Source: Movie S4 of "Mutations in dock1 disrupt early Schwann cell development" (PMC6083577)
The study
The authors study zebrafish carrying mutations in dock1, which encodes an atypical guanine nucleotide exchange factor that can activate the actin regulator Rac1. They examine successive stages of Schwann cell development along the posterior lateral line nerve, which runs down the trunk.

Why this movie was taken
It belongs to the live imaging of Schwann cell precursors and their actin. The larva is a homozygous dock1 stl145 mutant (premature stop codon) carrying Tg(foxd3:gfp), injected at the one-cell stage with sox10:Lifeact-RFP. Lifeact binds F-actin and is expressed mosaically, so only some sox10-expressing cells are labelled. This is the single Lifeact channel in grayscale (brighter means more signal); the GFP is in the companion Movie S3. The anaesthetised larva, in agarose, was filmed by confocal microscopy (20x) every 3 min for 3 h, about 30–33 hours post fertilization; 60 frames. One panel; no clock or scale bar is visible in the frames seen.

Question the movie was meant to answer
In a dock1 mutant, how do the labelled cells behave over time, and where within them is F-actin found?

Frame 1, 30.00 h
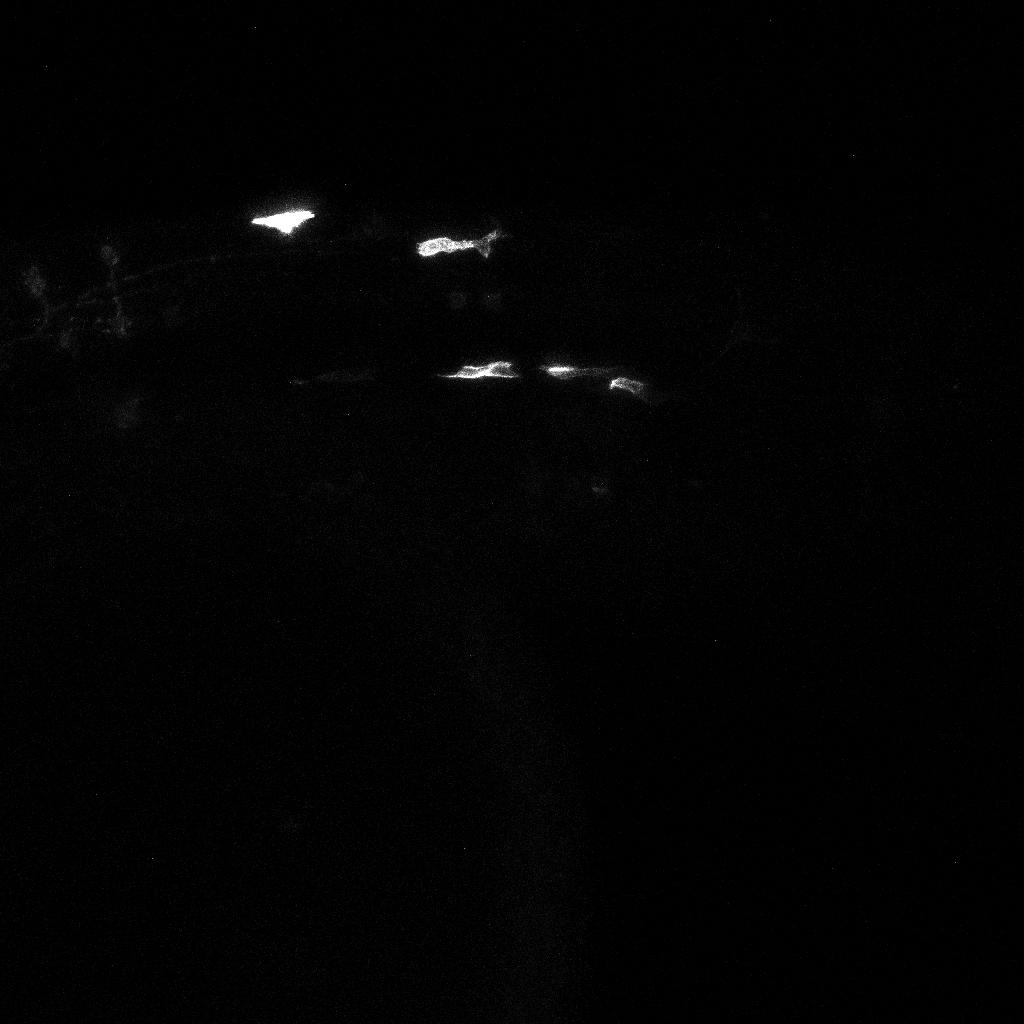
Schwann cell precursors are neural crest cells that travel down the trunk with the growing posterior lateral line axons, later dividing and sorting and myelinating those axons. In crawling cells generally, Rac1 drives branched actin assembly that pushes the leading edge forward, while contractile actomyosin helps bring up the rear. Dock1 can activate Rac1, so the mutant tests whether precursors without normal Dock1 can still build polarised actin, extend processes and advance. Because Lifeact is mosaic, dark stretches may hold unlabelled cells, and the nerve itself is invisible here.

At 30 h, a few labelled cells lie end to end in a thin row, stretched along a shared axis, as expected of precursors on the nerve. F-actin outlines their edges and tapering processes, and is concentrated in a dense streak in one cell and at one end of the last cell in the row, whose opposite end continues into a faint extension. So these mutant cells can already elongate and distribute actin unevenly; whether they migrate cannot be judged from one frame. The two brighter cells nearer the dorsal side, one with a forked process, are probably other sox10-expressing crest derivatives, perhaps pigment precursors. Brightness between cells partly reflects expression level.

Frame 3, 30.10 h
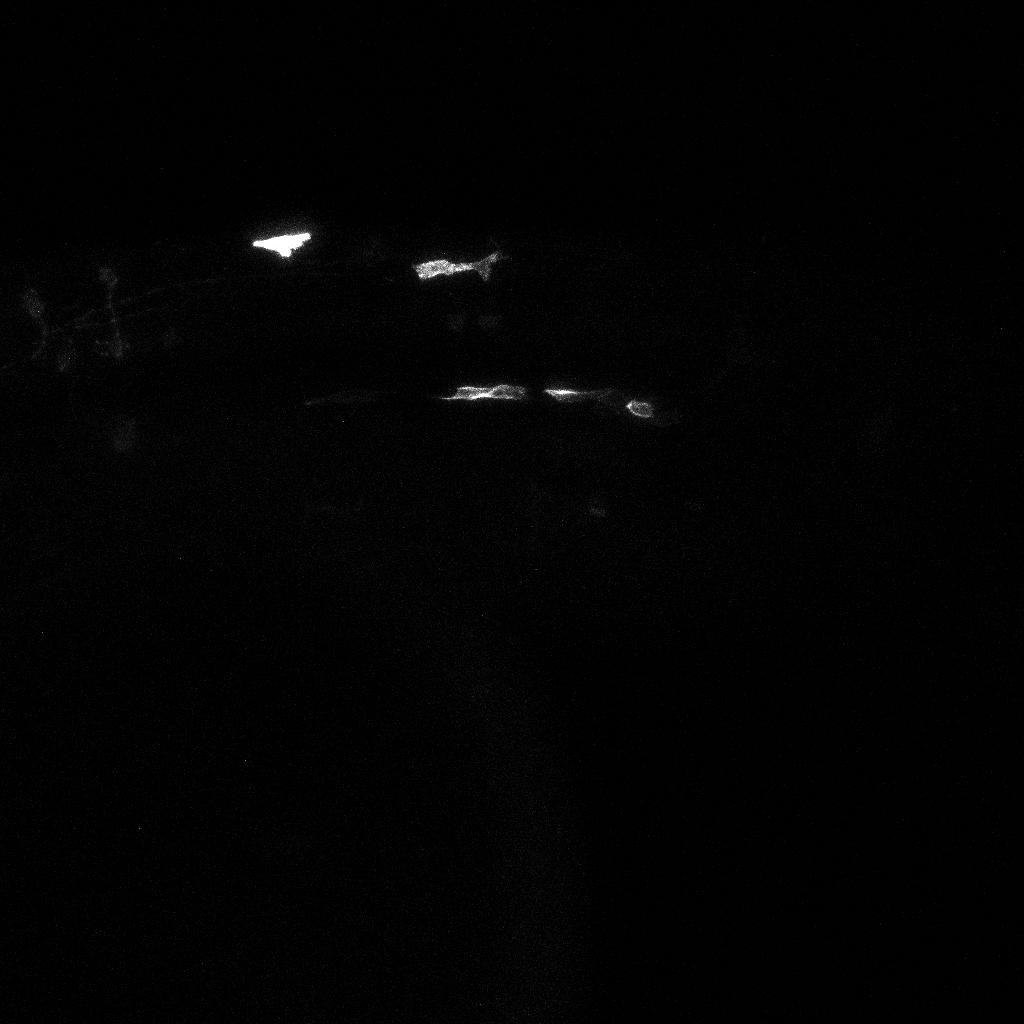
The front of the precursor row is already advancing in this dock1 mutant. Over six minutes the last cell's actin-rich body moves away from its neighbours by nearly half its own length, presumably tailward, and its faint extension reaches further ahead. The dorsal cells barely move along this axis, so the advance is not just the whole larva drifting. The faint cell at the other end also shifts forward, while the two between them mainly lengthen at their front ends and their rears hardly move.

The last cell's F-actin tightens from an angular outline into a rounded cup that is brightest at its rear edge. The next cell likewise keeps its dense streak toward the rear. This would fit actomyosin contracting behind the cell body to pull it forward, though myosin is not labelled. The faint extension leads the way. Some Rac1-type protrusion probably persists without Dock1, perhaps through other exchange factors.

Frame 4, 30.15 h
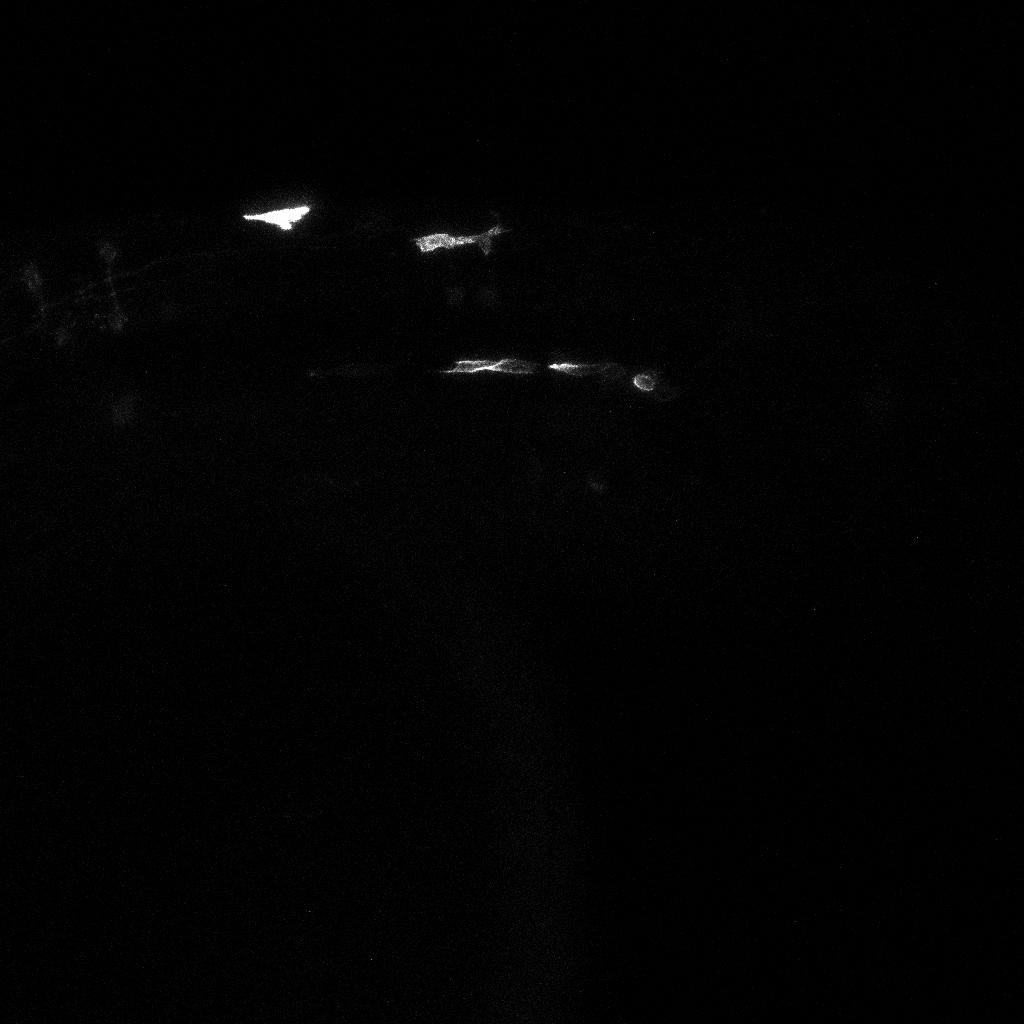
The dock1 mutant precursors keep inching forward, and two of them now bring up their rears. The whole larva drifts dorsally, but fixed spots nearby do not shift along the nerve axis, so the small tailward displacements belong to the cells. The last cell's rear keeps nearly the pace of the previous six minutes, covering about a fifth of its body length in three: its pointed rear draws in while the front of its actin-rich body barely moves, and the F-actin cup becomes a nearly closed ring behind a faint, blunt forward lobe. This fits rear retraction with cortical tension rounding the body. Rounding before division is another possibility, but one frame cannot show it.

The next cell's rear, almost stationary before, also moves up, with F-actin still densest at that end. The cell behind it lengthens at its front while its rear stays anchored. Its crossing actin lines may be the edges of two overlapping cells. Extension and retraction thus still occur without normal Dock1, though not in step between neighbours.

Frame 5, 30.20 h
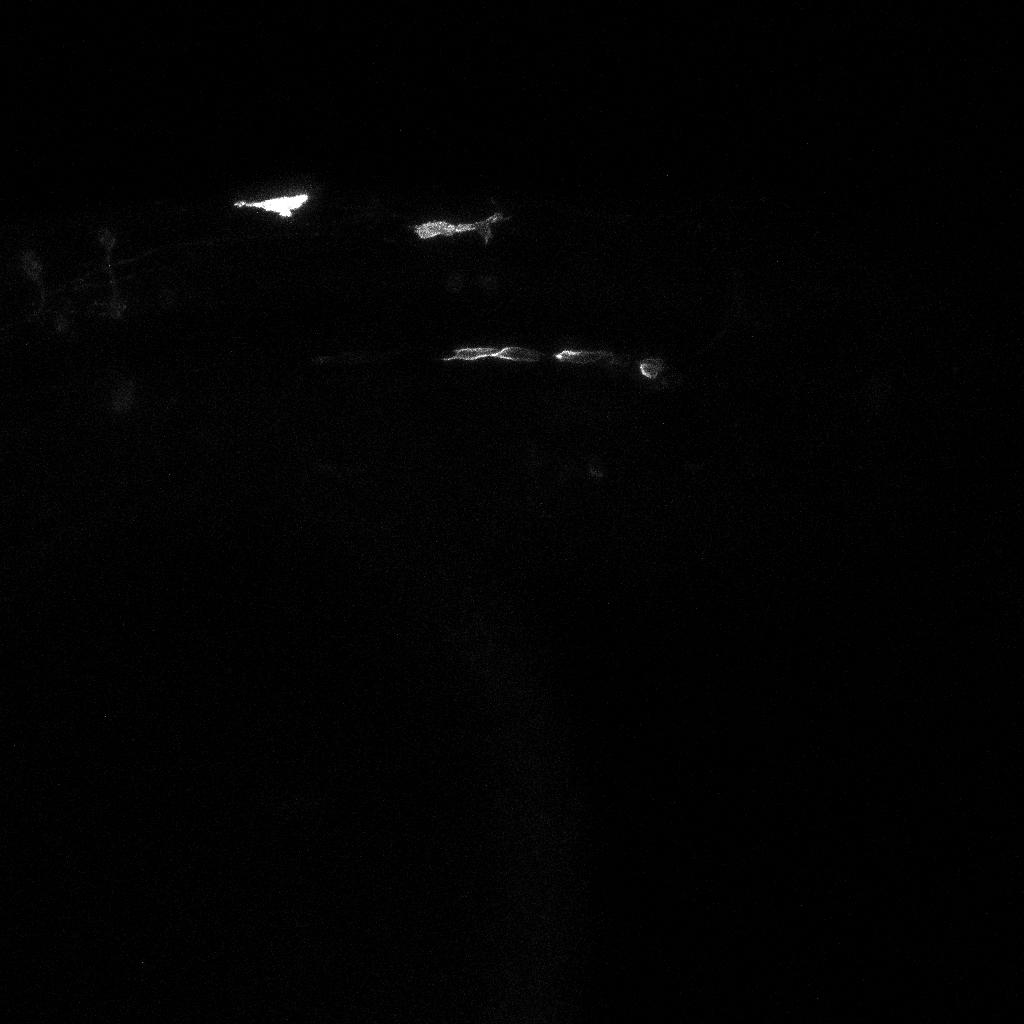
The dock1 mutant precursors keep creeping tailward, with the rears of the two leading cells now advancing together. Both move a similar small step beyond fixed spots. The last cell travels as a unit, and its ring reopens into a cup, with F-actin strongest along the rear and ventral edge. That restored front-to-rear asymmetry makes rounding for division less likely, though three minutes cannot exclude it.

In the next cell, the long actin streak condenses into a bright knob at the rear tip as that tip moves up, while the front gains little, so the cell shortens. Rear contraction with release of adhesion would produce this, but neither is labelled.

Behind it, the rear end stays anchored while the front and the actin crossing both slide forward. The front part now looks like a separate tapered outline, strengthening the two-overlapping-cells reading: the front cell is probably advancing past a more stationary one. The brightest dorsal cell extends a thin process headward, so protrusion also persists off the row.

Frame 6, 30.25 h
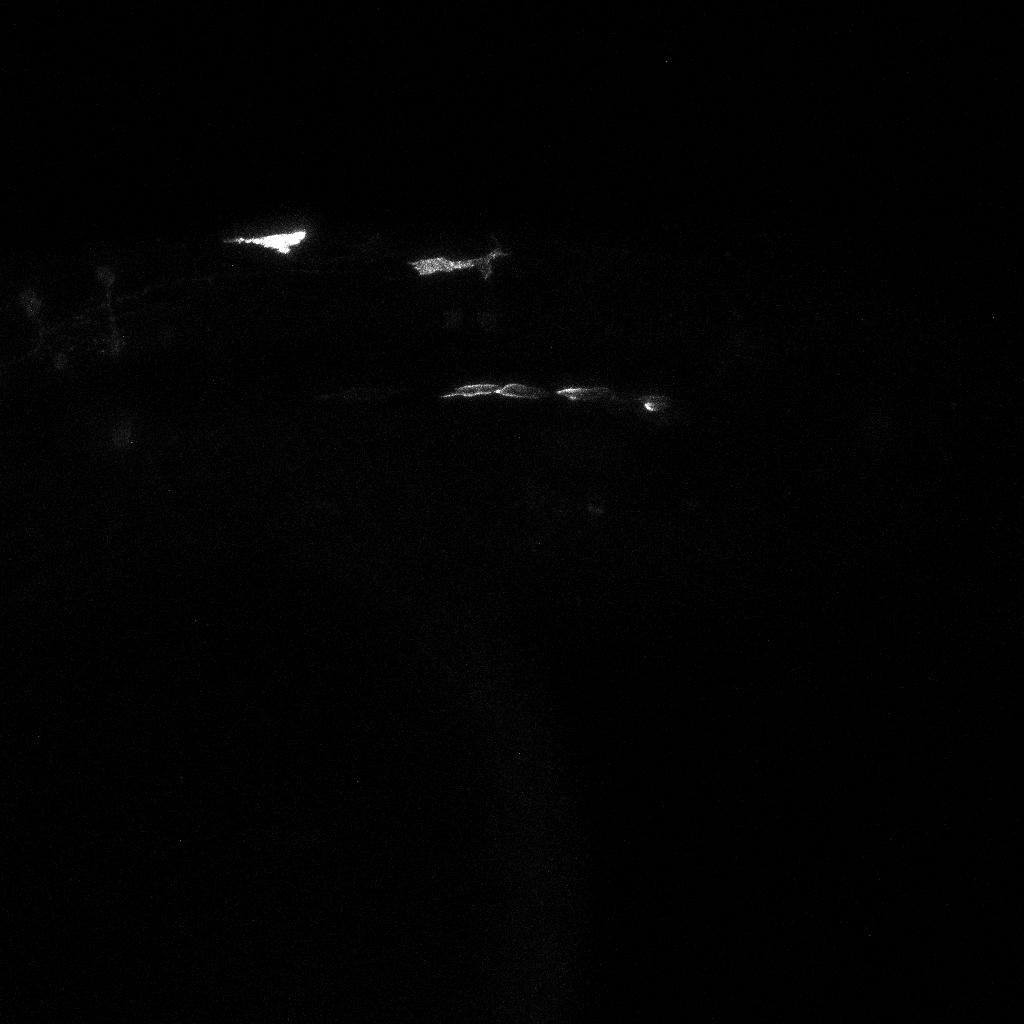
The last precursor gathers its F-actin at the rear while continuing to creep tailward in the dock1 mutant. The whole larva shifts ventrally, but relative to fixed spots the cell's rear still gains a little ground. Its open cup collapses into a compact crescent at the rear-ventral corner, behind a faint, elongated body. This looks less like rounding for division and more like local contraction at the rear, though a change of focus with the shift could have dimmed the rest of the ring.

In the next cell, the rear knob spreads out into bright dorsal and ventral edges behind a pointed tip, so that condensation was brief. The cell itself gains little.

Behind it, the front of the presumed pair slides closer to this cell while its rear end stays put. A bright F-actin spot now marks the crossing, perhaps a contact between the two cells or simply overlapping cortices. Cycles of actin gathering and spreading thus appear to continue without normal Dock1.

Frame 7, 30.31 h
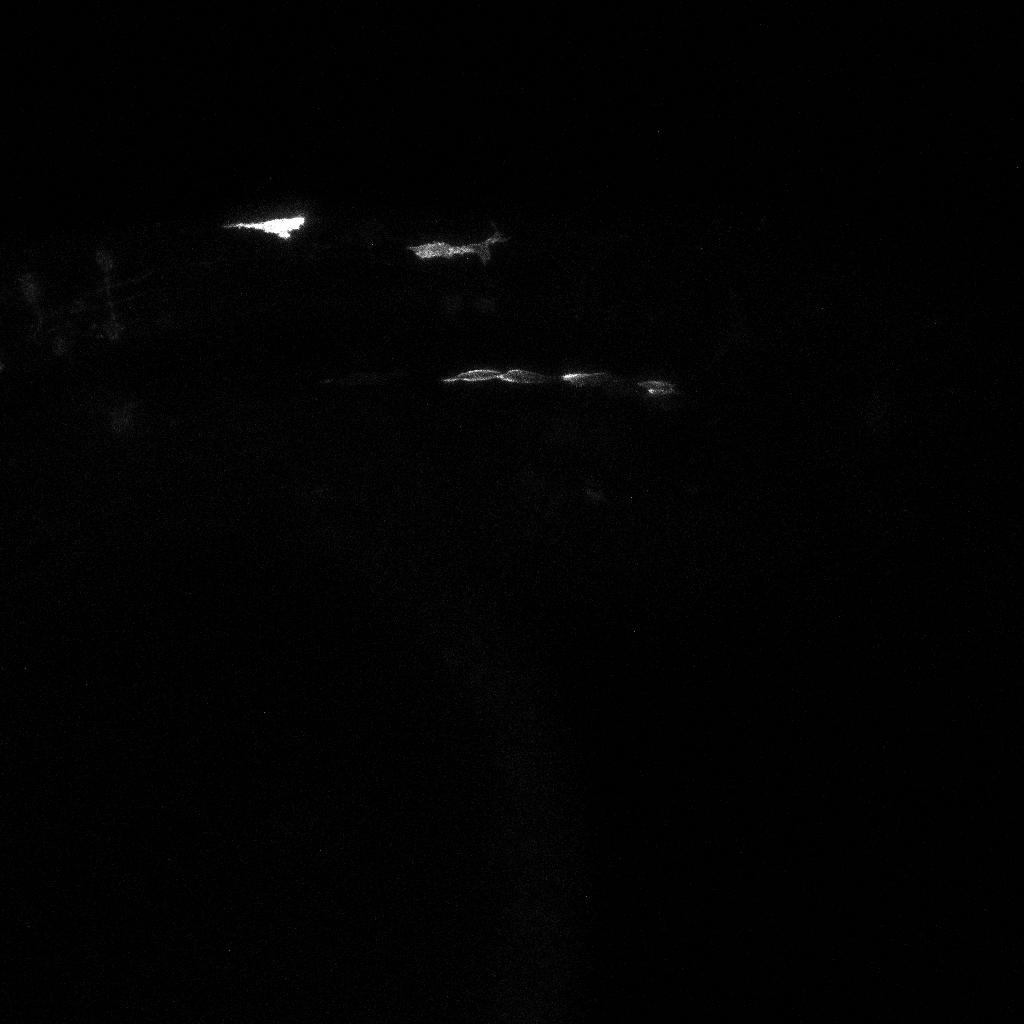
The last precursor releases its concentrated rear actin in this dock1 mutant, and its advance pauses. The larva drifts dorsally again, but fixed spots hold their place along the nerve axis, as does this cell's rear. The compact crescent gives way to F-actin along the dorsal and ventral edges, leaving only a small ventral spot. The crescent was therefore a brief gathering, and the spindle-shaped outline argues further against rounding for division. Contraction followed by relaxation and actin turnover would explain this, though a focus change may have brought the edges back into view.

The next cell instead draws its rear up a small step while its front gains nothing clear. Its F-actin shifts back to a dense dorsal streak at the rear, consistent with renewed rear contraction. Behind it, the presumed pair stays almost in place. The bright spot at the crossing fades, so it probably reflected passing overlap or local actin rather than a lasting contact.

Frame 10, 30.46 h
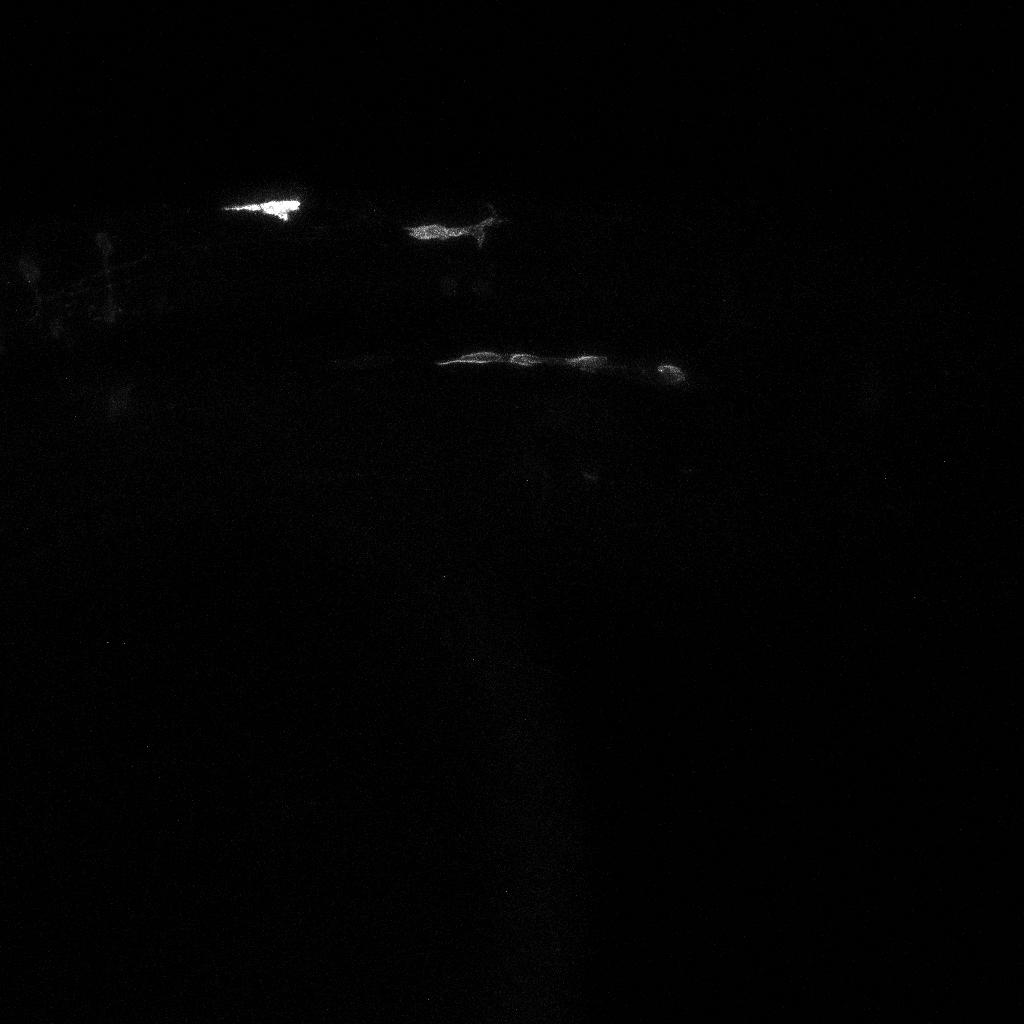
The last precursor resumes its advance in this dock1 mutant by bringing up its rear. The larva drifts dorsally and slightly headward, so this tailward movement is real and even understated. Most of the rear's gain comes in one quick step. Its front gains less, so the cell becomes a compact, rounded outline. F-actin gathers briefly at the rear tip, then forms an arch along the dorsal and front edges with a bright point left behind. Rear contraction and release after the pause would explain this. Rounding for division remains possible, but the lopsided actin and continued travel argue against it.

The next cell also draws in its rear, more slowly, as its dense streak spreads around a short spindle, and the last cell pulls away from it.

In the presumed pair, the front cell shortens into its own closed outline. The one behind shifts its body forward while its rear tip stays anchored by a thin, actin-lined process. This further supports two cells, and shows body movement and tail release are separate steps.

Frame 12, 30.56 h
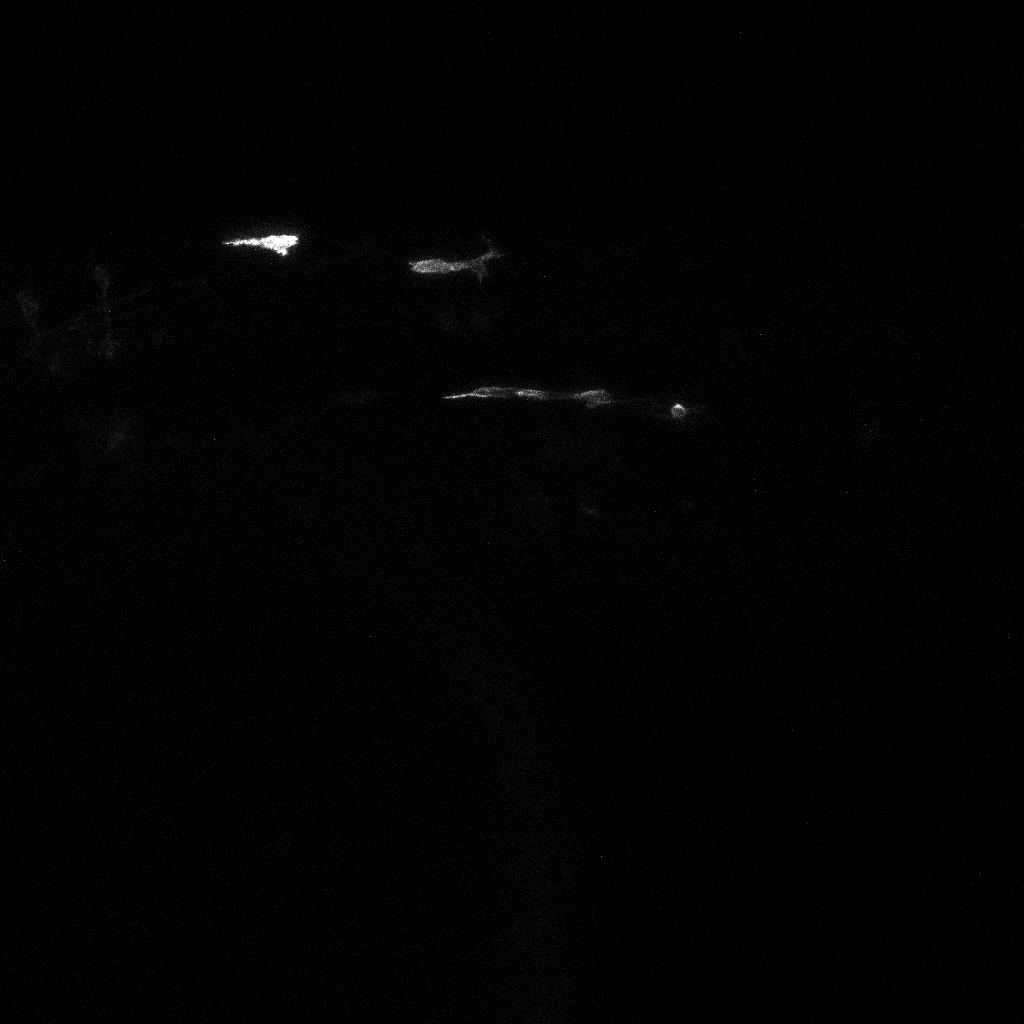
The last dock1 mutant precursor finishes another rear retraction by drawing its F-actin into a tight cortical knot. The larva drifts ventrally with little movement along the nerve axis, so the tailward shifts are the cells' own. The rear moves up while the front of the actin-rich part holds, shrinking its outline to about half its former length. The broad arch becomes a small ring, brightest dorsally, with a faint process ahead. Strong cortical contraction would explain this, perhaps with cell contents flowing into the dim front. Rounding for division remains possible, but the small size and persistent process do not favour it; a focus change may exaggerate the shrinkage.

The next cell also advances its rear more than its front, keeping a dorsal F-actin arch above a ventral lobe. In the presumed pair, the front cell briefly rounds, then flattens into a spindle. The cell behind begins to release its anchored tail, whose tip creeps forward without snapping free. Slow adhesion turnover under tension probably allows this, so tail release does not absolutely require normal Dock1.

